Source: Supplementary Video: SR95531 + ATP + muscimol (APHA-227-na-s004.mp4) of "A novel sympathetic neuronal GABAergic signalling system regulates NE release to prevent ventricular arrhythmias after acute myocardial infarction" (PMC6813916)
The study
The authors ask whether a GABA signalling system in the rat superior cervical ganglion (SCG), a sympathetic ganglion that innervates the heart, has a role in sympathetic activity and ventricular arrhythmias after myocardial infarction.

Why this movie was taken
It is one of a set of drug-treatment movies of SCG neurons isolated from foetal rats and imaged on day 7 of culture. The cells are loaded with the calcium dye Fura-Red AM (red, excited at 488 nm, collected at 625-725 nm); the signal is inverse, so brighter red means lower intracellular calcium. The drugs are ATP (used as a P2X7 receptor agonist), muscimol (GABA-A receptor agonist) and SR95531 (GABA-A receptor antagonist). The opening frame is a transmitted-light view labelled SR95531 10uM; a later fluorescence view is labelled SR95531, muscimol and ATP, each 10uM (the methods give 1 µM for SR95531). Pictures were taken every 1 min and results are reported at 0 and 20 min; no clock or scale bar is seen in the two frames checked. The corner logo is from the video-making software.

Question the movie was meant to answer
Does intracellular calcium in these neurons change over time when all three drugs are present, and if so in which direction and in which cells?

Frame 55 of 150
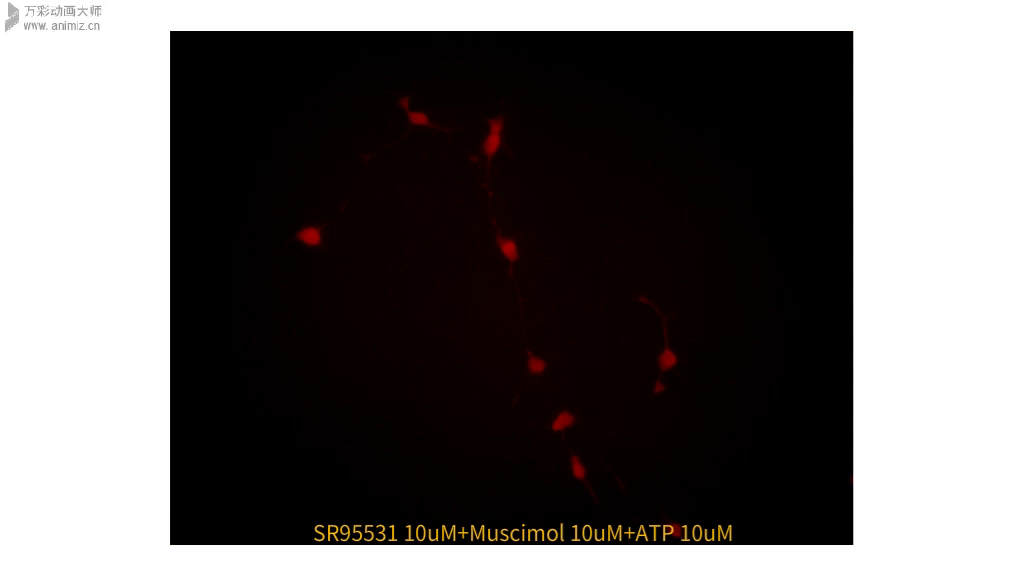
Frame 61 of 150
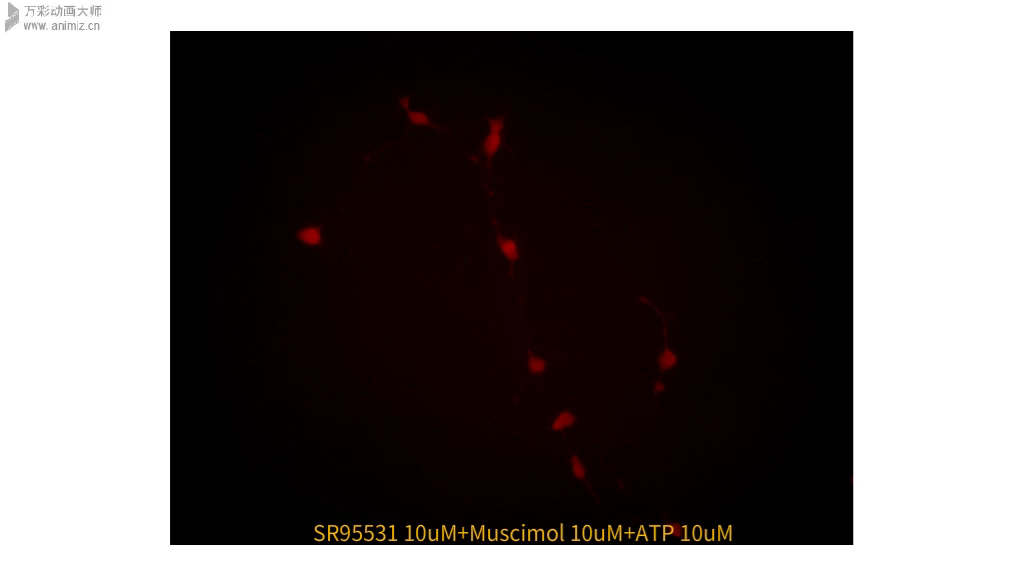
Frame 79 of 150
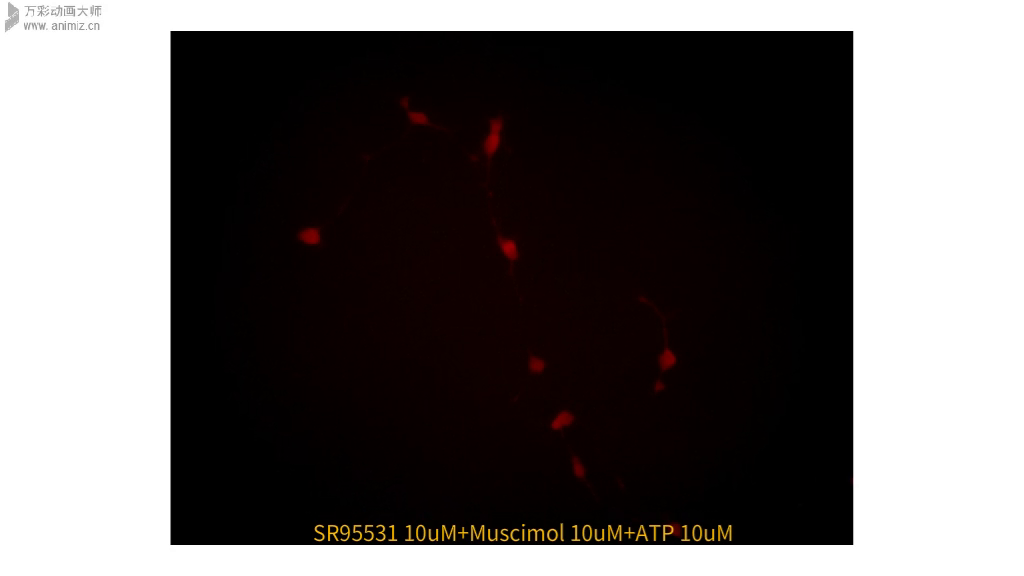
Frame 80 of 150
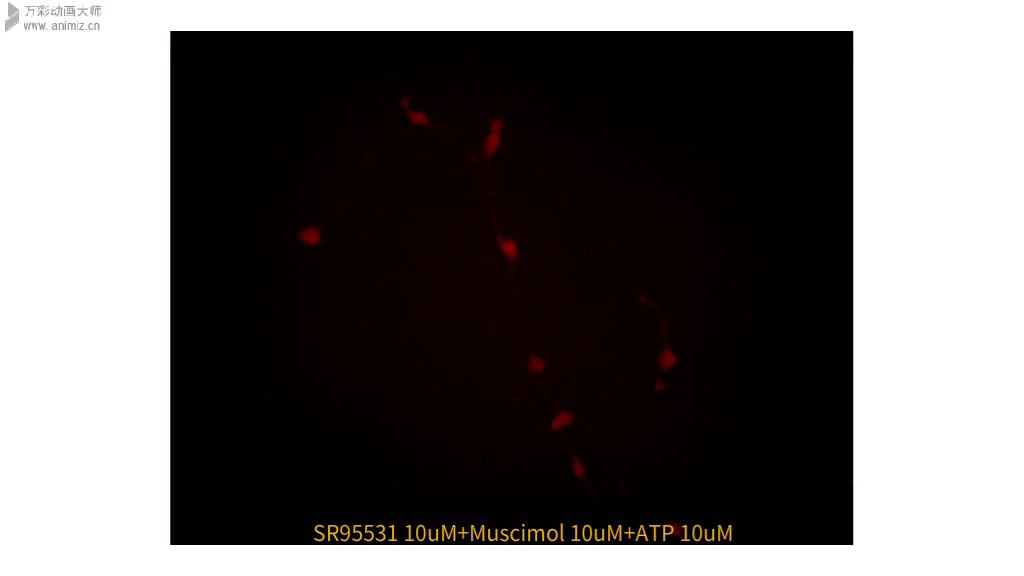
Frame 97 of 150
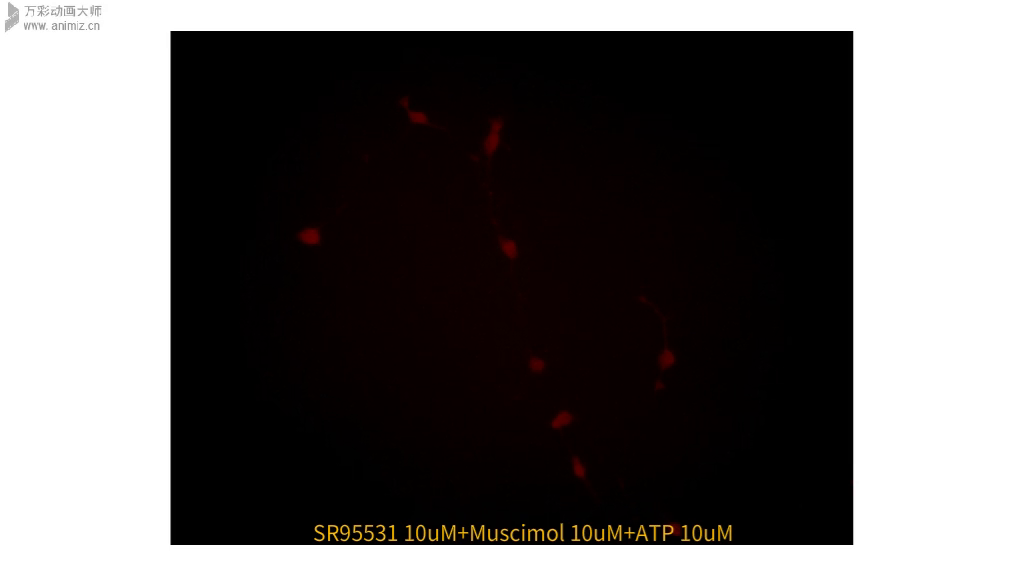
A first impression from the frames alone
Cells reach the low-signal state at different times, and the upper-chain neurons fall late and sharply. Seen: the lower slender bipolar cell dims first and stops falling by about frame 65, and the small round neuron stops by about 90. The middle neuron and the one above it stay bright until about 91-97, then lose more than a third within a few pictures. Bath ATP reaches all cells, and uniform bleaching should not give such different times. Inference: each cell may cross a threshold set by its own receptors, store filling or pump capacity, after which calcium control fails over to a new level. Compression could sharpen the steps.

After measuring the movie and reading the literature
Some neurons reach low dye signal late, abruptly
In one dish given ATP, most of ten neurons begin to dim at about the same time but finish at different times: one settles early, while two brighten again and then drop suddenly about ten pictures later, for a reason the movie cannot show.

Limits first. This is one field of ten measurable neurons in compressed, single-wavelength video. No ATP-free control or calibration exists, so neither ATP as cause nor any mechanism can be tested, and the pattern repeats in 0 of 2 other movies.

Within those limits the reader's description is right for the cells named. The slender bipolar cell falls from 80 to 43 units between frames 55 and 67 and stays near there to frame 136. The small round cell levels off by about frame 90. The middle neuron and the one above it lose more than half of their eventual fall by frame 80-82, brighten again by 11 units each, then drop abruptly: 47% over two pictures ending at frame 96, and 38% in one picture at 96-99. Such late sharp falls occur in 2 of 10 cells, and clear recovery beforehand in 3 of 10. With this inverse dye, this would be calcium rising, partly recovering, then rising for good.

Two parts need correction. The upper cells did not simply stay bright. Nor do cells begin separately: 7 of 10 pass the same early mark at frame 61. What differs is when they finish.

Compression matters. When I encoded a smooth fall common to all cells at low quality, false steps of 20-44% appeared, mostly near key frames, and settling times scattered. The shared step at frame 80 and the middle of the order are therefore insecure. But the simulation gave no rise above 3.6 units, against 9-11 seen, and the late drops lie off the key frames. Position and width of the cells are stable, and the drops are confined to somata.

The reader's private-threshold idea is untested. Completion is ordered from bottom to top (rho -0.89), even without the two earliest cells (rho -0.80, p 0.017), but half-fall and onset are not, so a travelling front or slow drug arrival is weak. Light damage remains open, because nine of ten cells had lost 15-31% before ATP. In favour of an effect after ATP, the largest one-picture fall grows from 3-8% to 11-38% in 10 of 10 cells.

The other movies show common early falls, and later one-picture falls of 18% or less. The paper shows only 0 and 20 minutes. Stochastic delayed calcium deregulation is known in glutamate-treated cortical neurons (PMC9313431). I hold a calcium basis at about 45%: a possible new setting for a known behaviour. The test is fast ratiometric imaging with an ATP-free control.

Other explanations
1. Position-dependent cause (slow mixing of ATP, or spread along the chain), about 20%. For: completion order follows y (rho -0.89, n = 10; still -0.80, p 0.017, without slender and edge cells). Against: at half-fall there is no order (rho -0.47, p 0.18; 0.05 without those two cells) and onset has none (rho -0.23, p 0.52), which speaks against delivery delay; compression scatters settling times; direction chosen after seeing data. Distance from the slender cell fits as well (rho 0.85), so mixing and spread cannot be told apart.
2. Light damage or ageing under repeated excitation, not ATP, about 20%. For: 15-31% loss before ATP in 9 of 10 cells; no ATP-free long movie. Against: larger steps only after ATP.
3. Bleaching, illumination, focus or compression alone, about 15%. For: background jumps; simulation makes 20-44% false steps and scattered settling; shared step at key frame 80. Against: three recoveries of 9-11 units, late steps off key frames, stable shape.

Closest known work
Nearest opened: PMC9313431, rat cortical neurons in 100 µM glutamate, where the time of delayed calcium deregulation in individual neurons is stochastic and coincides with mitochondrial depolarisation. Same: single neurons fail at different delays to a lasting state. Differs: glutamate, cortical neurons, excitotoxic dose, calcium and mitochondria measured. What would be left as new is only the setting (sympathetic neurons, ATP with GABA-A drugs) and the partial recovery before the last fall in 3 of 10 cells.
Not opened (abstracts or openings only): PMC11507231 (scratch injury), PMC5640625 (astrocyte waves by gap junctions and ATP), PMC6394642 (glutamate deregulation). Searches on SCG neurons and ATP returned no single-cell delayed deregulation to ATP; weak evidence of absence.

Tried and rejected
Focus or drift; radial illumination (radius rho 0.27) and starting brightness (rho 0.31) as predictors; codec as sole cause of the late drops and recoveries, though it is not rejected for the step at 80 or for mid-range settling times. A travelling front is downgraded: absent at half-fall and onset. Correction to my first draft: pre-ATP loss is 15-31% in nine cells, not 8-31%. The edge cell overlaps the caption. Some masks in the other movies failed (stage shift, bad rings) and were left out. A check gave no output and was rerun as a check.

